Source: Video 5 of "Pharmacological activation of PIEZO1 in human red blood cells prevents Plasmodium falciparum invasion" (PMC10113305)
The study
The authors treat human red blood cells (RBCs) in vitro with chemical activators of the mechanosensitive cation channel PIEZO1, such as Yoda1, and test which steps of the P. falciparum (3D7 strain) blood cycle are affected.

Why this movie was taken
It is the vehicle control for the Yoda1 experiment. RBCs were mock-treated (0.5% DMSO, 10 min), washed and kept at 37 °C for 5 h. They were then mixed with purified late-stage infected RBCs, held before parasite release by the PKG inhibitor C2, which was washed off before mixing. Single-panel transmitted-light brightfield, 63x objective, complete medium, 37 °C, 5% CO2; no fluorescent marker. The authors labelled two RBCs 1 and 2. The printed clock runs from 0 to 240 s over 417 frames. Scale bar 5 µm.

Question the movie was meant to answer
Once the block is lifted, how do the parasites and the surrounding mock-treated RBCs behave, and does the shape or position of individual RBCs change, when and in which cells?

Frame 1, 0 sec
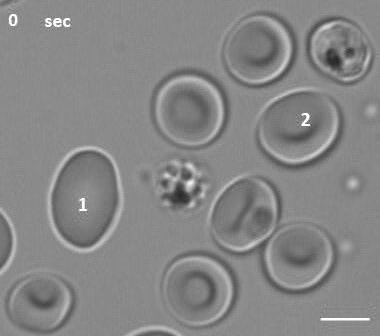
This is the step where *P. falciparum* passes from one red cell to the next. A mature schizont holds around twenty merozoites packed around haemozoin, the crystal left from digested haemoglobin. Normally the kinase PKG triggers protease release, the vacuole and host membranes break, and merozoites scatter. Each must quickly bind a new red cell, which often buckles, then enter through a tight junction; from other work, the host often turns spiky (echinocytic) afterwards. C2 held PKG off, so washing it out should let ready schizonts rupture nearly together. PIEZO1 activation would admit calcium and, through Gardos channels, dehydrate the target cells; these DMSO-treated cells set the baseline.

At 0 s the central schizont is fully segmented, with merozoite-sized grains clustered around dark haemozoin. It lacks the smooth rim of a haemoglobin-filled cell, so its host membrane is probably already leaky or collapsed, but the merozoites have not dispersed. A second infected cell, beyond RBC 2, keeps its rim and pigment. Most neighbours are smooth, dimpled discs; RBC 2 has an off-centre dimple and RBC 1 is oval without one. The cell next to the schizont contains a fold and a round body, perhaps a younger parasite. No cell is spiky, and no invasion is evident.

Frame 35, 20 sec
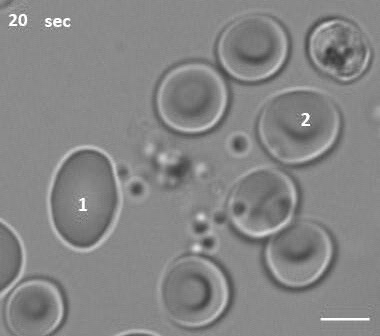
The schizont completes egress: its remaining envelope gives way, merozoites spill toward the folded neighbour by 3 s, and by 10 s they are scattered among the surrounding cells. This fits protease-driven membrane breakdown after PKG release, and supports the earlier reading that the host cell was already compromised. The haemozoin stays behind with some merozoites still clustered around it.

Contact follows within seconds. A merozoite reaches the folded neighbour's rim by 13 s, overlaps it at 16 s and lies within its outline at 20 s, while that cell shifts, looks rounder and its fold blurs. This could be early entry, but a merozoite lying above or below the cell would look similar. Merozoites also touch RBC 1, whose nearby rim dents slightly at 16 s, probably a local response to adhesion. RBC 2 shows a faint irregularity at its lower edge at 20 s. No cell is spiky yet. The second infected cell's pigment gathers into one mass, by rearrangement or rotation, but it has not ruptured.

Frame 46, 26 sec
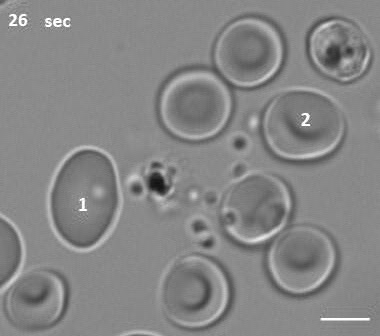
Merozoites are now probing red cells, and RBC 2 gives the clearest host response so far. A small body sinks just inside its lower edge, next to the folded neighbour, and a crease runs from it into the dimple at 21–22 s. The rim then springs back and carries a bright bulge in the same region at 22–24 s, which shrinks in place until the rim is smooth at 26 s, leaving the cell a flatter oval. This fits strong membrane buckling around an attached merozoite, then recoil; some of the change could be the cell tilting. In other work, recoil marks the switch from deformation to internalisation [PMC8206130], so the vanishing bulge may be the start of entry. A parasite slipping out of focus would look similar, so entry is not proven.

At RBC 1 a merozoite, out of focus and so probably above the cell, passes from the rim inward over 24–26 s without denting the outline, more like surface contact or drift than penetration.

The folded neighbour's merozoite now sits near its rim and travels with the cell as it shifts, which favours attachment over chance overlap but does not prove entry. The haemozoin, with a few merozoites still around it, abruptly moves into focus at 25 s. No cell is spiky, and the second infected cell stays intact.

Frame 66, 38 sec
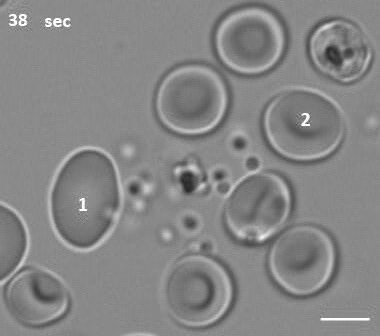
RBC 2 now probably holds a merozoite. Inside the stretch of rim that had bulged, a dark grain lies about 1 µm within the smooth outline at 28–31 s, then blurs away by about 33 s while the cell stays oval. A body that buckles the membrane, shrinks into the rim and reappears inside it is the expected order of entry, and the time since contact at 19 s fits other work, where deformation lasts about 10 s and internalisation 10–11 s [PMC4344246]. A merozoite sliding under or over the cell remains possible.

The most active contact now is on the folded neighbour. Its merozoite moves around the rim from the side facing the haemozoin to the far lower edge between 26 and 38 s. The cell's own round body turns much less, so rotation alone does not explain this; the merozoite probably glides or rolls over the membrane, as motile merozoites do in other work. From 36 s a straight crease crosses the cell, and by 38 s the rim around the parasite is bright and irregular, consistent with local buckling, although the crease may partly be the old fold coming back into view.

A merozoite stays near RBC 1's facing rim and ends lower along it, suggesting loose tethering, although the outline stays smooth. Another reaches the lower disc's rim at 36 s. No cell is spiky, and the second schizont remains intact.

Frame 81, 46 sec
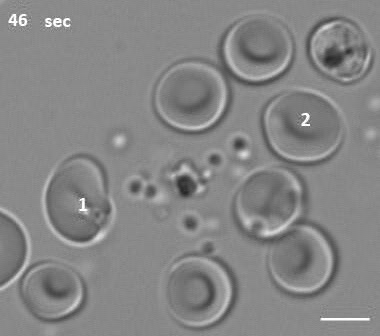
RBC 1 now buckles strongly around an attached merozoite, the clearest host response so far. Its oval outline stays smooth to 43 s while small bodies come and go along its facing rim. One grain settles at the lower rim, the rim blurs at 45 s, and by 46 s the side is notched, with a crease running inward from the parasite and the whole cell bean-shaped. So what looked like loose tethering gave way to firm engagement within about 3 s. In other work, merozoite adhesins (EBA and Rh proteins) gripping host receptors, with the parasite's actomyosin motor, produce such wrapping before entry. Some tilt probably contributes, and entry is not shown.

The folded neighbour's merozoite stops travelling and stays at the lower rim, seen just inside the outline at 46 s. Another passes over this cell at 40–42 s and leaves no visible deformation, so contact alone is not enough. RBC 2 stays oval, no cell is spiky, and the second schizont remains intact.

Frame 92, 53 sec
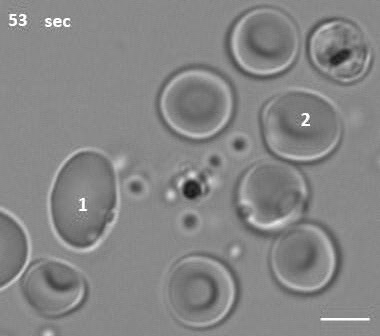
A merozoite now appears to be entering RBC 1. The bean shape and inward crease persist at 47 s, but by 49 s the cell has sprung back to a smooth oval, as the elastic spectrin-supported membrane recoils. The parasite has not let go: from 50 s it sits on the lower facing rim as a round body that pushes the outline outward by about 0.4 µm. By 53 s it has sunk to the level of the rim, the bulge has flattened, and a faint spot begins to show just inside. In other work, recoil with the parasite held by its apical end comes just before internalisation, which then pulls the host membrane in around it [PMC8206130]. A second, brighter grain wanders within the outline and is probably a merozoite lying over the cell.

RBC 2's edge facing the haemozoin flattens, and a pale spot appears inside it near where the dark grain was lost. This could be the same parasite at another focus.

The folded neighbour's merozoite moves around toward the side facing the haemozoin, but the cell's internal round body turns the same way by a similar amount. Here the parasite is probably fixed to a rotating cell, unlike its earlier independent travel. The second schizont remains intact though its pigment now forms a compact rod, and no cell is spiky.

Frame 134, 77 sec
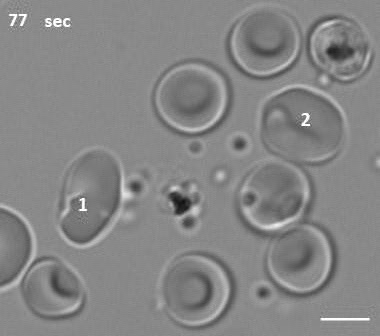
RBC 1 completes what looks like merozoite entry. From 53 to 57 s the body on its lower facing rim is drawn in to a small pit about 0.6 µm deep; the pit closes and the rim is smooth by 59–60 s. A pale spot remains just inside and keeps its place, as expected of an internalised parasite. The roughly 9 s since the body stood out at 50 s matches the 10–11 s mean reported for internalisation [PMC4344246]. A different merozoite sits at the far rim from about 61 s, apart from a gap near 71 s, and notches the cell deeply at 75–77 s, so an invaded cell can still be gripped by another parasite.

RBC 2 changes shape more slowly. The pale spot sharpens inside the edge facing the haemozoin from 57 to 69 s as the outline grows angular; a furrow runs from it into the fading dimple, and the rim is drawn to a corner by 73 s. This lasts too long for simple buckling. It may be a delayed response to the probable entry at 22–31 s, although another merozoite pulling out of focus, or tilt, could contribute.

The folded neighbour's merozoite projects beyond the rim at 65 s, arguing against my earlier suggestion of entry by 20 s. It then lies inside the outline, on or within the cell, at 73–77 s. No cell is spiky, and the second schizont remains intact.

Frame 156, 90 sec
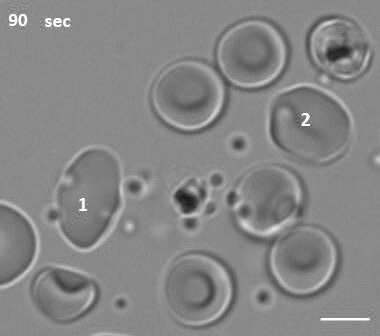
RBC 1's second buckling, unlike its first, does not lead to entry. Its far-side notch shrinks around a dark merozoite by 79 s, and by 83 s the membrane has recoiled to a smooth oval with the parasite projecting outside. The parasite stays on that rim to 90 s, so adhesion outlasts the deformation. A further out-of-focus body crosses the cell at 85–87 s and reaches its upper far rim by 90 s, leaving little deformation; it is probably gliding or drifting over the surface. The spot inside the lower facing rim, left where the first parasite sank in, keeps its place while these other bodies come and go. That favours an internalised parasite over a merozoite lying on the cell.

The folded neighbour acquires another merozoite on its facing rim at 85 s. This one remains outside, while the earlier parasite stays within the outline, so several merozoites can engage one host. RBC 2 keeps its pale spot, furrow and angular outline, a lasting change of shape rather than a passing bump. It fits a cell reacting to a parasite inside it or still gripping it, though its own folded shape could contribute. No cell is spiky, and the second schizont remains intact.

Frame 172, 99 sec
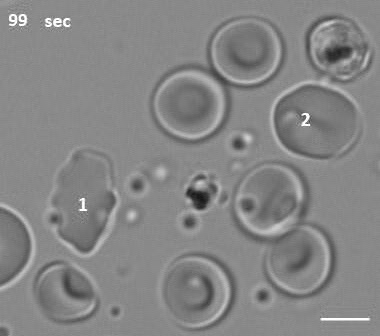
RBC 1 now turns echinocytic, the first cell here to do so. Its far upper rim grows angular by about 92 s and scallops at 94 s; by 97–99 s bumps and points ring most of the cell. Unlike the earlier single notches, this change spreads across the membrane while the unlabelled red cells stay smooth, so it reflects a response of this cell rather than the medium. It begins about 32 s after the facing-rim merozoite sank from view at 59–60 s, matching the 31–38 s averages from the end of internalisation to crenation in other work [PMC4344246]. There, crenation is traced mainly to rhoptry material entering the host membrane rather than to calcium-driven dehydration: it survives chelation of host calcium [PMC4344246] and inhibition of the Gardos channel [PMC8206130]. Attached merozoites whose entry is blocked can also cause it, so the parasite still outside the far rim could contribute. The spot inside the facing rim stays in place.

The folded neighbour's second merozoite slides up the rim and appears to detach by 94 s, so that contact was reversible. Its earlier parasite remains within the outline without crenation. RBC 2 rounds slightly but keeps its pale spot and furrow, and the second schizont remains intact.

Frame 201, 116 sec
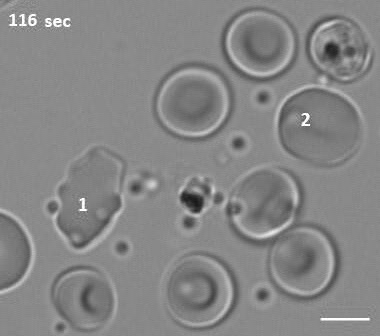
RBC 1's echinocytosis persists, unlike its earlier buckling, which sprang back within seconds. Points and scallops are still present at 116 s, and the cell looks somewhat more jagged, while its unlabelled neighbours stay smooth. This fits a lasting change in its membrane, such as parasite lipids inserted into the bilayer. The far-rim merozoite comes to lie clear of the body by 107–116 s, still in contact, so it has not entered. The pale spot inside the facing side has kept its place since the merozoite sank in there, as an internalised parasite would; a second spot that appears near it at about 103 s and another at the lower tip move, and are probably overlying merozoites.

The folded neighbour's merozoite shifts from within the outline at 99–102 s to straddling the facing rim by 110 s, while the cell's internal round body barely moves. This favours surface attachment over the possible internalisation raised earlier; partial entry cannot be excluded.

RBC 2 rounds up, and its dimple is reduced to a faint straight furrow by 116 s, with the pale spot still near the edge facing the haemozoin. The cell is therefore not simply returning to its starting shape. The second schizont remains intact, although its pigment rod now appears as a compact mass beside a smaller dark grain.

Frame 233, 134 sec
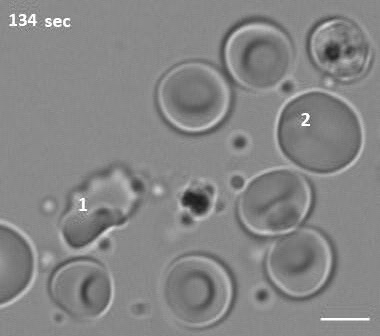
RBC 1 stays echinocytic, then suddenly changes posture. Its jagged outline holds to 131 s, but by 134 s the body has bent or tipped, with its upper part out of focus and bumpy and its lower lobe still sharp. The crenated cell probably has a poorer grip on the substrate and swings up, though active wrapping cannot be ruled out. The merozoite now at its upper facing edge had stayed nearly still nearby, so the cell moved against it. The far-rim merozoite is gone from that rim by 125 s, so crenation outlasts this attachment. The lower-tip spot wanders and was probably an overlying parasite; the facing-side spot stays put to 131 s, as expected of the parasite that entered there.

The folded neighbour's merozoite moves from straddling the rim to just outside it, so it had not entered. The internal body turns the same way, suggesting that cell rotation contributes. RBC 2 loses its last furrow and becomes a smooth, round cell without a dimple, while nearby unlabelled discs keep theirs. This is a new shape rather than recovery of the dimpled disc seen at the start. Its pale spot fades from view, perhaps by change of focus. The second schizont remains intact.

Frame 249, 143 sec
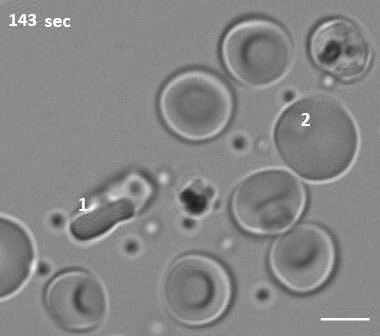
RBC 1 keeps swinging up onto its edge, which favours tipping over wrapping as the explanation for its earlier change of posture. Its sharp lower lobe narrows steadily and by 140–143 s is a slender rod with a slight waist, much like the side profile of a biconcave disc, while the rest leans out of focus. A stiffened, crenated cell with less substrate contact probably tilts easily, though merozoite pulling could contribute. Its spikes are harder to see in this view, so apparent smoothing is not evidence of recovery. The facing-side spot, probably the internalised parasite, can no longer be followed in this posture.

The merozoite at the cell's upper end hardly moves as the cell's outline sweeps past it, so its new position within that outline is probably overlap rather than entry. Another parasite, beside the lower edge, separates by 143 s. The folded neighbour also loses its rim merozoite by about 137 s. A merozoite touches or lies close to RBC 2's upper rim by 142–143 s without buckling it. The second schizont remains intact.

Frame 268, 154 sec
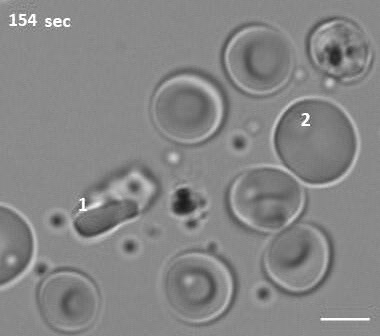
Merozoites are now spreading to cells beyond the labelled pair, but without the buckling that marks firm engagement. A bright, out-of-focus body beside the lower dimpled disc reaches its rim at about 149 s and lies over the dimple by 152–154 s. Another drifts across the cell at the edge of the field from 147 s. Both outlines stay smooth and neither body pauses at a rim, which favours gliding or drifting over the surface rather than entry. At 154 s a second merozoite touches the disc's upper rim, and a spot appears within the folded neighbour from about 151 s, again without denting.

RBC 1 stays tipped up, wobbling slightly. Its out-of-focus part remains angular, so its crenated state probably persists. The dark body over its upper end has stayed almost still since about 116 s while the cell swung onto it, so it is probably a merozoite stuck to the substrate rather than one attached to this cell.

The merozoite near RBC 2 moves away by 147 s, leaving a smooth, round cell: that contact was brief or only a near miss. The second schizont remains intact.

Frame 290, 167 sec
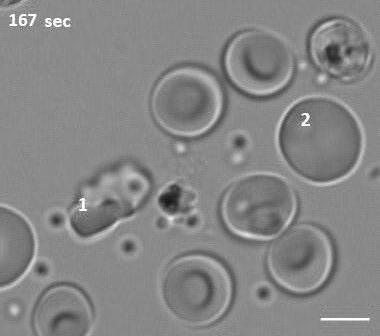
RBC 1 remains echinocytic, and its scalloped far edge is clear again by 165–167 s, so the earlier smoother look was indeed an effect of posture. It rocks over several seconds, then its sharp, rod-like lobe broadens by 167 s as it probably begins to settle back. The merozoite at its upper end stays almost fixed while the cell's edge swings onto it at 158–163 s and back over it, so it still appears to rest on the substrate or lie beneath the cell.

The bodies over the lower disc and the edge-of-field cell move to the rims by 157–158 s and are outside by 163 s, confirming passage over smooth surfaces rather than entry. In contrast, the folded neighbour's spot travels and turns with the cell and its internal round body as the cell separates from RBC 2. This favours a parasite attached to or inside it, though a membrane fold remains possible. RBC 2 stays smooth and round, and the second schizont remains intact.

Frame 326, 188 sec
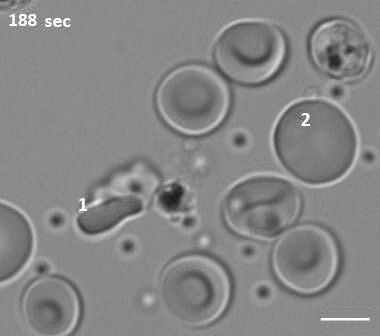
Firm host engagement stays rare, and RBC 1 is still the only echinocyte. It did not settle flat as I suggested at 167 s: its sharp lobe narrows again by 170 s and is a slender, waisted rod by 188 s, while its out-of-focus part stays lumpy. Crenation has now lasted about 90 s, consistent with a sustained ionic or membrane change. The cell shifts toward the haemozoin while the dark body over its upper end barely moves, again suggesting a substrate-bound or underlying merozoite rather than entry.

The folded neighbour's crease sharpens from 177 s and by 188 s crosses the cell from near the parasite-like spot, as the cell becomes more oval. Merozoite-induced buckling is possible, but this cell was folded at the start, so rotation or flexing may explain it.

A merozoite meets the lower disc's rim at 181 s and is clear by 184 s, and others lie close to RBC 2. Neither host dents, so these encounters look weak. The second schizont rearranges its pigment but remains intact.

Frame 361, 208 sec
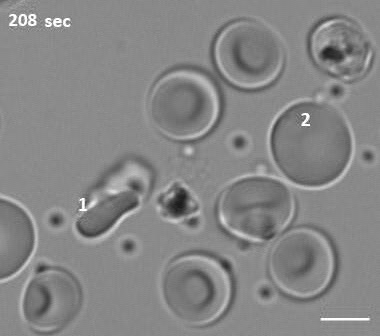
A merozoite now holds on to the lower disc, again without producing deep buckling. It reaches the rim at about 191–195 s and stays there to 208 s, while another lies along the upper rim by about 198 s, comes up beside it and leaves by 205 s. The lasting contact contrasts with the disc's earlier brief encounters and suggests adhesion, though no entry shows. At the lower disc's left-hand dimpled neighbour, a parasite stays still while the cell shifts up to it and tilts between 191 and 195 s. This parasite has kept its place since before 150 s, so the cell probably tipped against a substrate-bound merozoite rather than being pulled by one.

The folded neighbour's pale spot shifts to its rim by 205 s and fades by 208 s, more like a surface parasite or moving fold than an internalised one. Its crease straightens and softens but persists, favouring the pre-existing fold over acute buckling.

RBC 1 remains tipped; its smoother-looking raised part does not establish recovery. The haemozoin cluster turns abruptly by 208 s, revealing merozoite-sized grains still around it. RBC 2 stays round, and the second schizont remains intact.

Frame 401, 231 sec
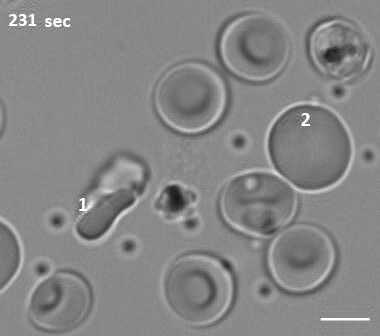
Merozoites keep sampling red cells late in this window, but almost none of the contacts become firm. The lower disc's merozoite is the exception, holding one place on the upper rim throughout. That fits lasting adhesion, yet the membrane neither dents nor crenates, so attachment alone does not reproduce RBC 1's response. A second body beside it at 215–220 s leaves by 224 s.

The disc's left-hand dimpled neighbour slides away by about 232 s while its merozoite stays where it was, confirming that this parasite rests on the substrate rather than gripping the cell.

Over the folded neighbour, pale bodies touch the haemozoin-facing rim at 212–220 s, then one or two spots lie within the outline from 224 s. Their changing number and position suggest merozoites passing over the cell rather than entering. Its crease persists.

RBC 1 rocks past a nearly stationary dark body, and its raised part stays irregular, so crenation probably continues. RBC 2 remains smooth and round, and the second schizont remains intact.

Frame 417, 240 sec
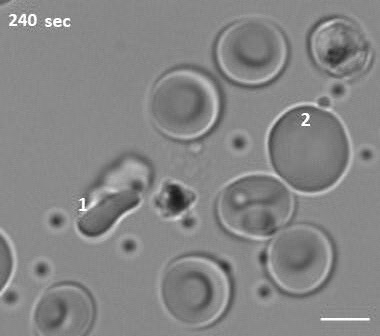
Free merozoites are still reaching new hosts as the movie ends, but contact alone rarely provokes a response. One comes to the rim of the lower disc's right-hand neighbour at about 235–236 s, slides down it by 237 s and stays to 240 s; another sits on RBC 2's upper rim at 240 s. Neither membrane buckles. A third hovers just off an upper disc, perhaps held on the substrate. The lower disc's merozoite shifts slightly with its cell, strengthening the case for adhesion. Of the folded neighbour's two spots at 233 s, one soon disappears, as expected of passing parasites; the other and the crease remain.

RBC 1 stays tipped and irregular, so its echinocytosis, begun at about 92–99 s, shows no clear reversal; in other work it lasts 5–10 min [PMC4344246]. Over four minutes, this control shows egress, repeated probing and two host cells that respond strongly. In RBC 1 a merozoite sinks through the rim at 50–60 s and crenation follows; in RBC 2 one probably enters at 22–31 s, and the cell later loses its dimple and becomes round without spikes. In other work, about a quarter of 3D7 invasions are not followed by crenation [PMC4344246]. The second schizont never ruptures, so release after C2 washout is not fully synchronous.

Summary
A *P. falciparum* schizont must rupture so that its merozoites can find and enter new red cells. Here the central parasite, already segmented at 0 s within a probably compromised host, began spilling merozoites by 3 s and had scattered them by 10 s, leaving haemozoin and some merozoites behind. This fits PKG-dependent egress after C2 washout. Merozoites touched many cells, but two hosts responded strongly. RBC 2 buckled at 20–22 s; the parasite's bulge on the rim vanished by 26 s and a grain lay inside at 28–31 s. The cell turned angular and furrowed from about 52 s, and was round without a dimple by 134 s. RBC 1 buckled at 46–47 s, recoiled, and drew a merozoite in through its facing rim at 50–60 s. A second merozoite notched it at 75–79 s without entering. RBC 1 turned spiky from 92–99 s and stayed irregular to the end, tipping up from about 132 s. In other work, crenation follows entry by about half a minute [PMC4344246] and is attributed to parasite material remodelling the host membrane [PMC8206130]. Most late contacts were passing or non-deforming. The second schizont stayed intact.

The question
The movie largely answers this. Mock-treated cells permit merozoite release (0–20 s), contact, deformation and, very probably, invasion. Entry is clearest in RBC 1 (50–60 s), where the parasite stands out on the rim, sinks, and leaves a spot that keeps its place to 131 s. It is less certain in RBC 2 (22–31 s), where the parasite is briefly seen inside and movement over or under the cell could look similar. The video's legend names both cells as invaded. Only RBC 1 becomes echinocytic, from 92 s and without clear reversal by 240 s; RBC 2 changes to a round, dimple-less cell. Several other cells shift or turn, notably the folded neighbour, while most outlines stay smooth. One control field cannot show whether Yoda1 changes any step.

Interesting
First, RBC 1's crenation begins about 32 s after the parasite disappears into it and outlasts the far-rim merozoite's attachment. I am fairly confident that the first parasite is the trigger. Crenation can also follow attachment when entry is blocked [PMC4344246], so the second merozoite may contribute. Labelled merozoites with a rhoptry reporter and a host membrane dye could separate the two.

Second, RBC 2's dimple shrinks to a furrow by 116 s and is gone by 134 s, although its outline stays more than 8 µm wide. That is too wide for a normal red cell that has swollen into a sphere. Lattice light-sheet work found that invaded cells become more spherical as membrane is taken into the vacuole [PMC8206130]; here a changed height, tilt or curvature is also possible. My confidence is low, since focus affects dimple and rim contrast, although an unlabelled disc nearby keeps its dimple. Confocal volume imaging, including untouched cells, would distinguish these.

Third, several free merozoites hold their positions to within about 0.3 µm over tens of seconds while cells move past. They probably stick to the substrate, which could remove them from the invasive pool; confidence is moderate. Coated or non-adhesive surfaces, with invasion counted per released merozoite, would test this.

